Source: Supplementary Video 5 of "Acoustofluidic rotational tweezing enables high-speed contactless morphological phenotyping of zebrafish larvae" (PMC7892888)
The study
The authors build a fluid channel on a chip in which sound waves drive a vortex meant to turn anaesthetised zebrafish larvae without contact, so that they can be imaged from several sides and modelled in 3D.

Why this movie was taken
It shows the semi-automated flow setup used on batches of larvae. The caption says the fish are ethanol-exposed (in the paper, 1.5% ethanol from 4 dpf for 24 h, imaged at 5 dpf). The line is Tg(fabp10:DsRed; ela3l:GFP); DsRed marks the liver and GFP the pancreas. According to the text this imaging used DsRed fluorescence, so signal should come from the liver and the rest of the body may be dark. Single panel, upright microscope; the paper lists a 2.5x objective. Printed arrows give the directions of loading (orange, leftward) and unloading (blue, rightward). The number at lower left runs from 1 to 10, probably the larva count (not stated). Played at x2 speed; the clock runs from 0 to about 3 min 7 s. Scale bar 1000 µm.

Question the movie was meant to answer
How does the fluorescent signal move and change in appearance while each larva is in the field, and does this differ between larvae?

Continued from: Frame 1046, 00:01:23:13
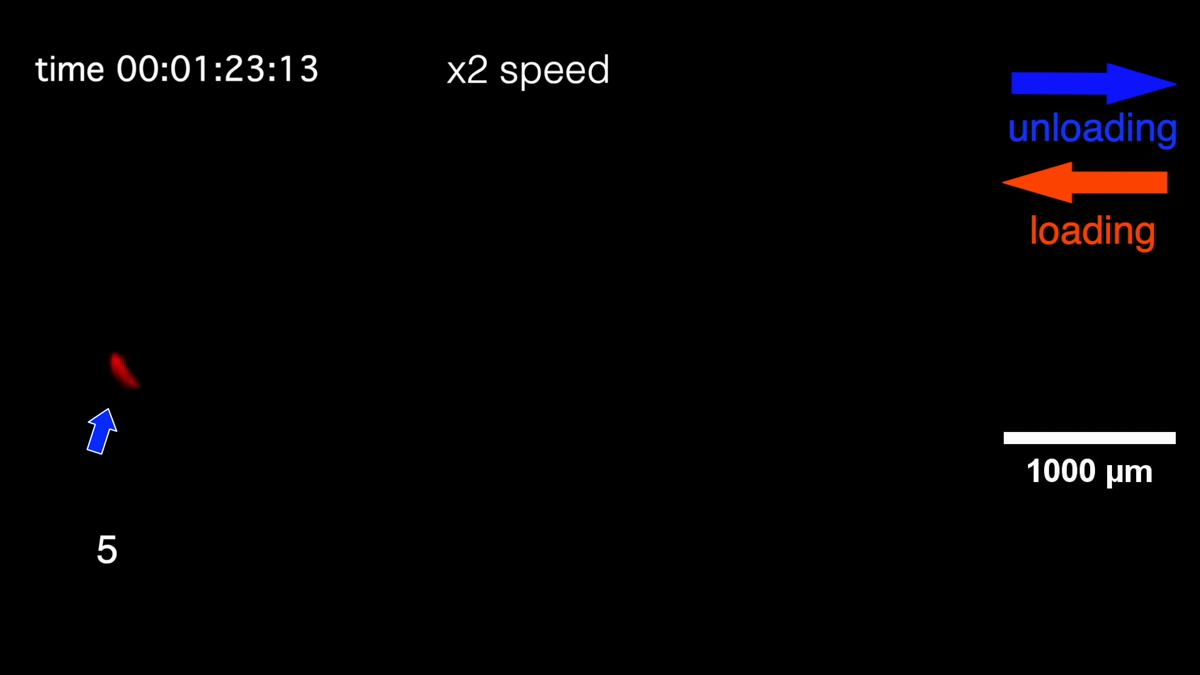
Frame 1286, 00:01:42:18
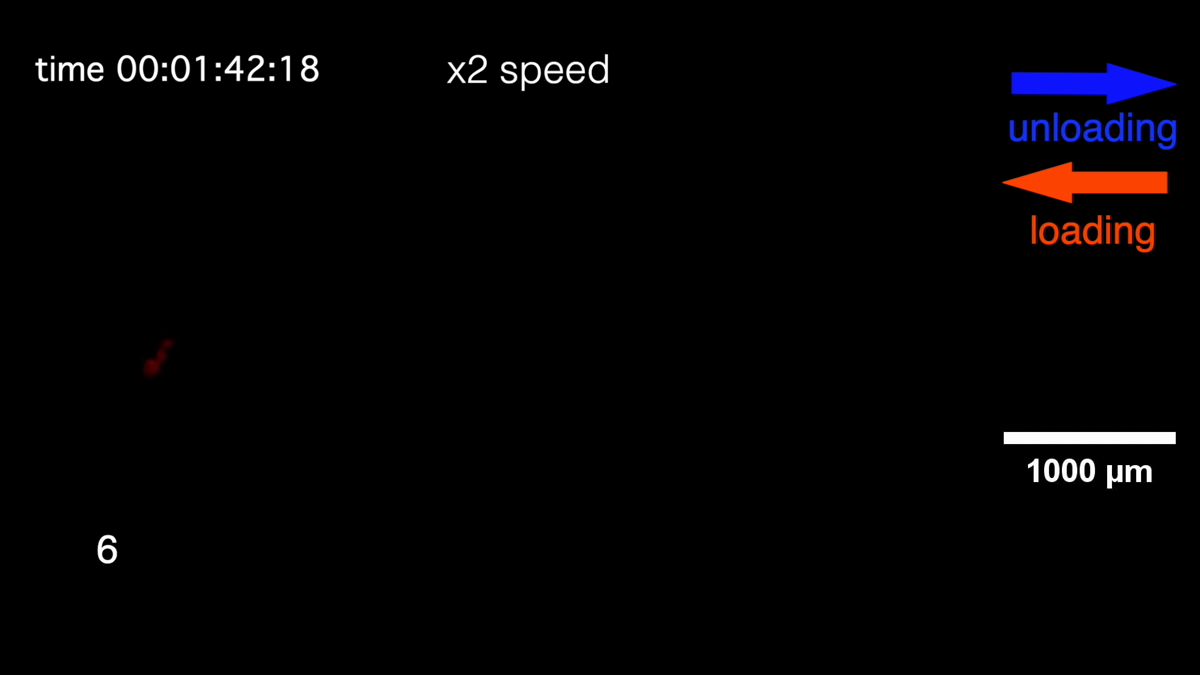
Larva 5 spins in place for about 12 s and is then flushed out, and larva 6 replaces it already turning. Larva 5's DsRed-positive liver cycles every 0.8 s or so through a bright slim bar, an oval with a bright rim, a small cap, a dim broad patch of opposite tilt and a dim crescent, about fourteen times, while swinging nearly 0.3 mm across the channel and hardly at all along it. The views always follow the same order, so these are full one-way turns. Summed signal changes about threefold within a turn but peaks stay level, so depth, edge-on lobes and overlying pigment modulate it, and bleaching does not.

At 1:35 the liver jumps 0.8 mm in the unloading direction and is gone within a third of a second. No liver is seen for 5 s.

Larva 6 is first seen near the loading end at 1:40.5. It drifts back about 0.3 mm and in again while its liver shows an oval, a three-beaded streak, a slim spindle, a round bright mass, a bright spindle and the beads again. The beaded streak is one side of a turning organ, about 0.27 mm long, and probably reflects overlying melanophores; the bright sides show that weak DsRed is not the reason for that dim view.

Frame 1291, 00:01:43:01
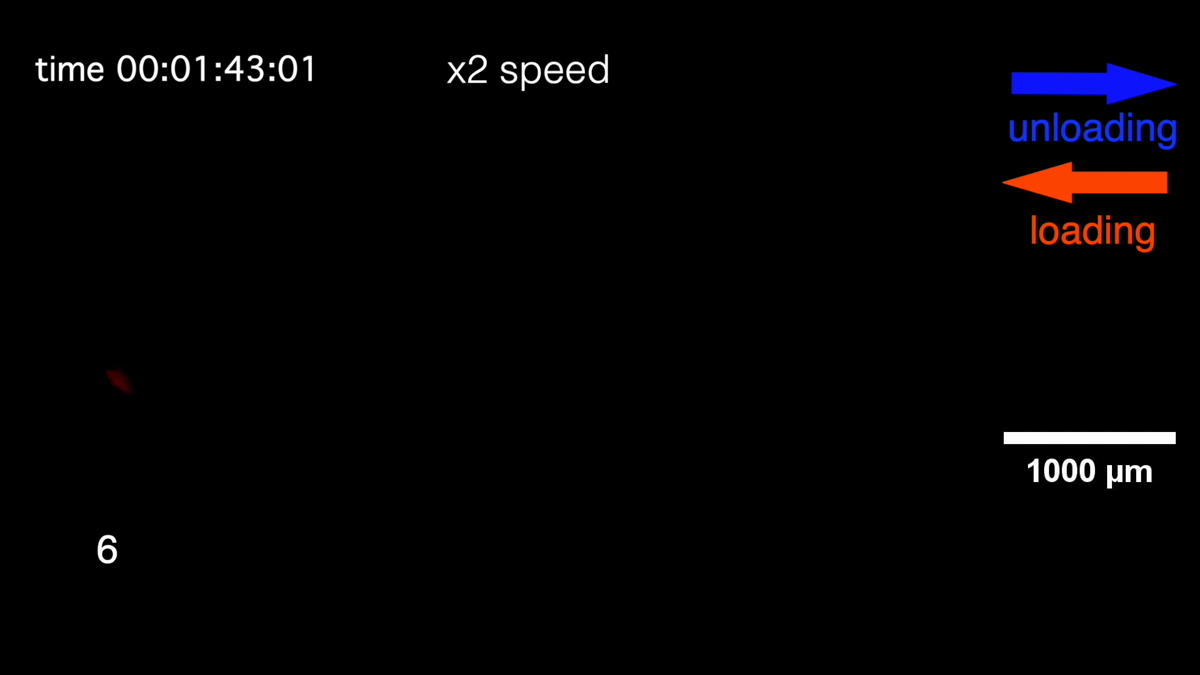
Larva 6 continues to roll quickly about its long axis while being carried a little farther in. In about a third of a second its DsRed-positive liver changes from a beaded, 0.27 mm streak to a shorter, continuous spindle of about 0.17 mm with the opposite tilt, and shifts about 0.2 mm in the loading direction and 0.12 mm across the channel. Pivoting the whole body this far is unlikely, because a 5 dpf larva is usually 3–4 mm long and lies along the channel; a ventral, off-axis liver swinging around during a roll explains both the tilt change and the sideways shift.

The beads disappear with the change of view, so they were probably strips of pigment or tissue over that side and not separate hepatocyte clusters. The spindle is dim here, yet the same larva showed a round bright mass and a brighter spindle a second or so earlier. Its dimness at this moment therefore belongs mainly to the side, depth or focus presented, and this single step says little about the DsRed level.

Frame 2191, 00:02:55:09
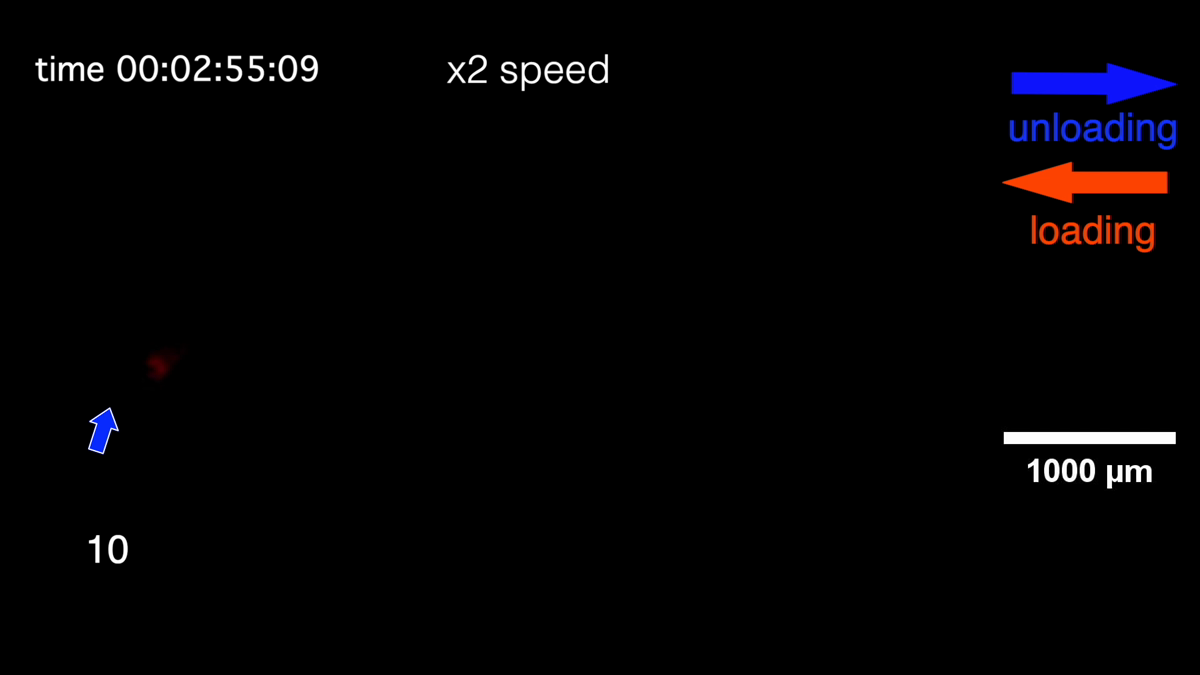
Larva 6 is unloaded, larvae 7, 8 and 9 each pass through a full rotation, and larva 10 has arrived and is turning. Larva 6 spins about every 0.76 s until it is swept out at 1:51. Larva 7 follows from 1:56 to 2:07, and its liver is the weakest so far, 0.10–0.16 mm long and nearly invisible on one side of every turn of about 0.8 s. Larva 8 (2:12–2:28) has a large, bright liver near 0.24 mm that turns about every 1.1 s, and larva 9 (2:33–2:45) another, near 0.25 mm, turning about every 0.9 s. Both show bent bars, broad masses and broken views like larvae 2 and 4, and larva 9 is carried about 3 mm in the unloading direction in a third of a second before it is gone.

Each fish is seen from all round, so hidden flanks cannot explain that larvae 8 and 9 give over ten times larva 7's signal. Hepatocyte mass, DsRed level or focus probably differ.

Larva 10 enters at 2:52 with a slim, weak liver, holds one aspect for under a second, then starts to roll and moves about 1.7 mm back from the loading end and in again. By 2:55 it is near 0.75 mm from the loading-side edge, like most earlier larvae, as a notched patch about 0.15 mm long.

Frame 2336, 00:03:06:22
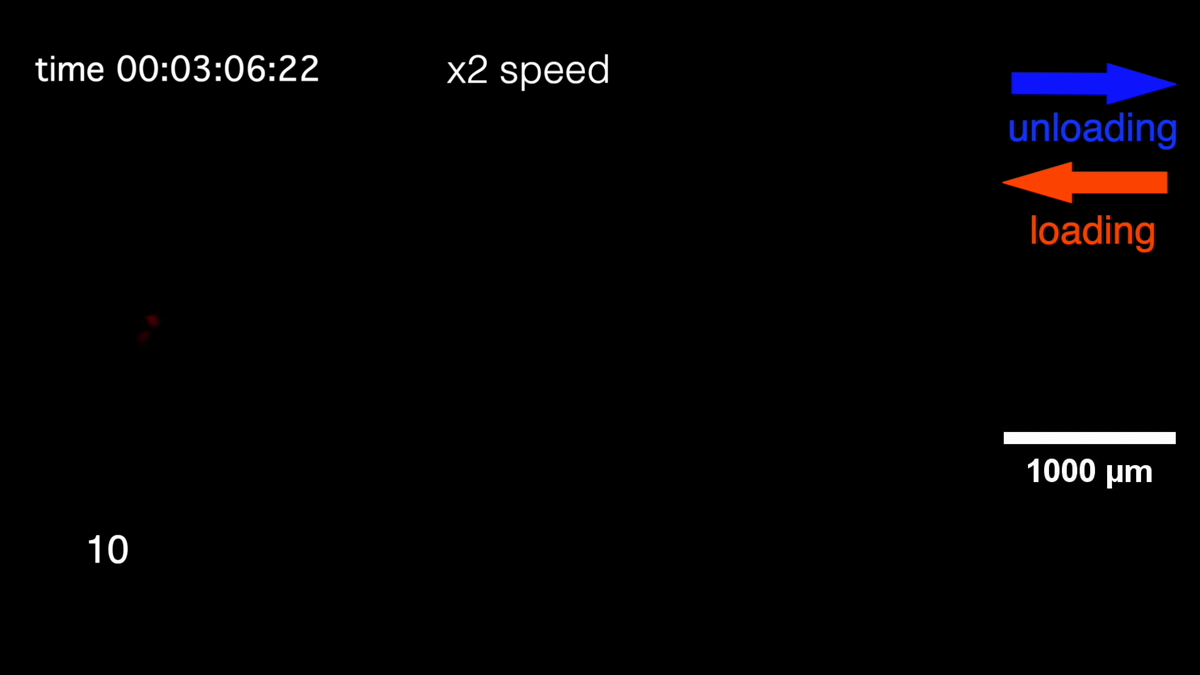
Larva 10 spins about its long axis while held near one spot, completing some twelve turns at about 0.9 s each. Its DsRed-positive hepatocyte mass cycles through a slim crescent, a brighter wedge with a tail about 0.24 mm long, a compact oval, a small cap and a dim patch tilted the other way, then the crescent again, swinging about 0.27 mm across the channel each time. The order does not reverse, so the body makes full one-way turns. The nearly dark cap view returns at the same stage of each turn, which suits pigment or body tissue lying over the organ on that side.

Across every side the liver stays far below larvae 2, 4, 8 and 9, so obstruction is excluded as the main reason, and low DsRed or less hepatocyte mass is favoured; focus at the holding site remains possible. Peak signal is nearly constant across the turns, so bleaching is not dimming it.

In the last view the liver, split into two dim patches, has moved about 0.1 mm in the unloading direction, a larger step than any in the preceding hold. Unloading has probably just begun.

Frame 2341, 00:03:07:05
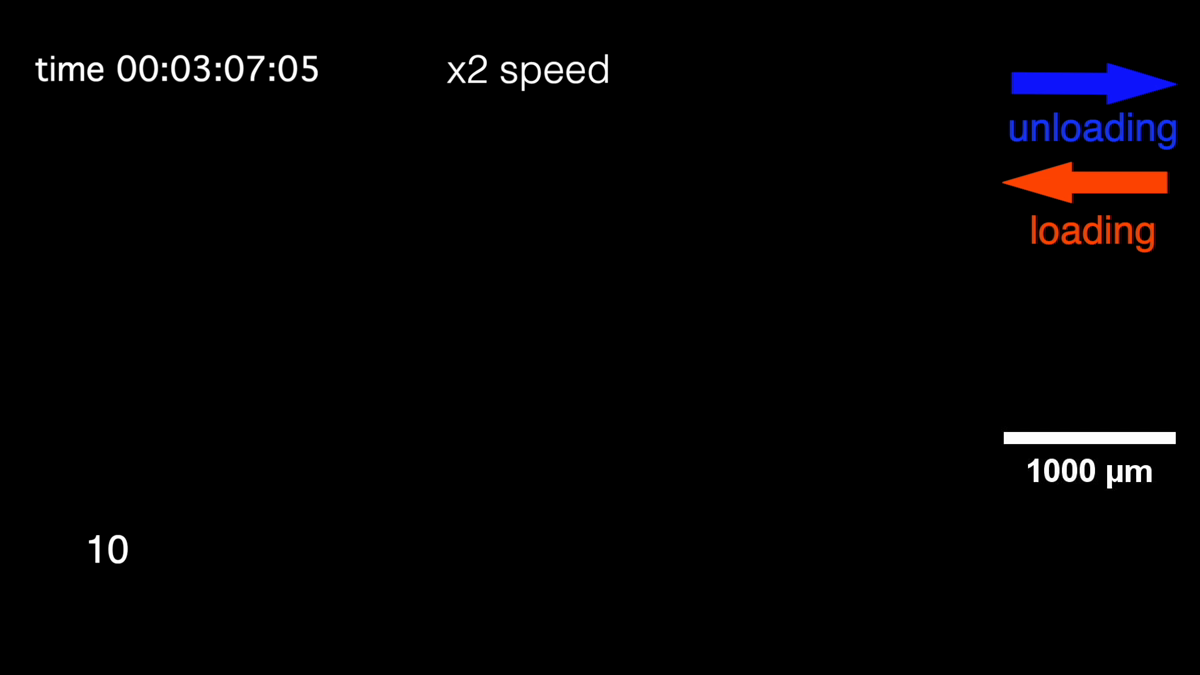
Larva 10's liver is gone in about a third of a second, most likely because the unloading flow sweeps the anaesthetised body away. It had already begun to move in the unloading direction, and no hepatocyte signal remains in the field, far too fast for reporter turnover. The exit itself falls between the frames, but earlier larvae behaved in the same way: larva 1 covered about 4 mm in a third of a second, larva 9 about 3 mm, and each field was dark in the next view. Motion blur would make so weak a liver still harder to see. Hiding by pigment is unlikely, since its darkest side returned within a fraction of a second on every previous turn, whereas here the channel stays dark.

Across the batch, each liver's signal changes with the side facing the objective, by about two- to threefold in most larvae, yet average signal differs about twentyfold between larva 7 and larva 2. Larvae 1, 3, 6, 7 and 10 stay weak through many full turns, while 2, 4, 8 and 9 are bright on every turn and 5 lies between. Differences in hepatocyte mass, DsRed level or depth of focus are therefore likely, but without untreated controls in this movie they cannot be attributed to ethanol.

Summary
Hepatocytes expressing DsRed mark the liver of each anaesthetised larva. All ten larvae go through the same sequence: rapid transport in the loading direction, a hold of several seconds during which the body spins about its long axis, and abrupt transport in the unloading direction. Larvae 1, 2, 4, 5 and 10 can be seen to hold nearly one aspect for about a second during or just after loading and to begin rolling only afterwards, so the torque is separate from the loading flow; an acoustic vortex is the likely source but is not visible. During the hold the off-axis liver swings 0.24–0.3 mm across the channel and repeats a fixed series of views (bent bar or crescent, broad mass, broken or nearly dark view) about every 0.8–1.1 s for some 7–15 turns. Larvae 2, 4, 8 and 9 have large, bright livers, larva 5 is intermediate, larvae 1, 3, 6 and 10 are weak, and larva 7 is weakest. Larva 3 brightens strongly only once, at about 41 s. These second-scale changes report transport and viewing side, not hepatocyte growth or DsRed turnover.

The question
The movie answers this well for movement. Each liver travels along the channel while loaded and unloaded; between, it swings across the channel and changes outline and brightness periodically. The views recur in a fixed order without reversing, so the larvae make full one-way turns and do not rock. In the companion two-colour movie of a larva through one rotation (Supplementary Video 3), liver DsRed varies nearly fourfold with side, which supports this reading. Larvae do differ: within a turn the signal of most varies two- to threefold, but average signal spans about twentyfold between larvae 7 and 2, and the brightest views are saturated, so the true span is larger. Viewing side alone therefore cannot explain it. No untreated fish appear here, so no difference in this movie can be assigned to ethanol.

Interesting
1. Siblings given the same exposure differ in liver signal and outline on every turn. This could reflect transgene dosage, hepatocyte mass, ethanol sensitivity or focus at the holding site. In the paper's liver models (Supplementary Video 6) five ethanol livers project about 1.7 times larger than five controls, if drawn at one scale, and in other work ethanol-exposed larvae score from thin, crescent-shaped to large, circular left lobes (PMC3759341). I am sure the signal differs, but unsure why. Genotyping, confocal volumes, hepatocyte counts and lipid staining alongside untreated siblings would separate these.

2. Gaps, beads and dark views return at the same stage of every turn in several larvae, so they are fixed anatomy: melanophores or body tissue over the liver, or spaces between lobes. I am confident they are fixed, but not which they are. Pigment-free larvae or matched brightfield images would test this; if pigment is responsible, it would bias liver models.

3. Larvae with brighter livers tend to spin more slowly: about 0.9–1.1 s per turn for 2, 4, 8 and 9, against about 0.8 s for 1, 3, 5, 6 and 7, with larva 10, weak but at about 0.9 s, an exception. A bigger or swollen body might feel more drag, but most of the slow spinners were also held farther from the loading end, where the vortex may be weaker, and the drive voltage could differ. In the paper's voltage series (Supplementary Video 2) one larva already ranges from about 0.65 s per turn at the highest drive to well over 1 s at lower ones. Brightfield measurement of body size at one position and constant drive would test it.

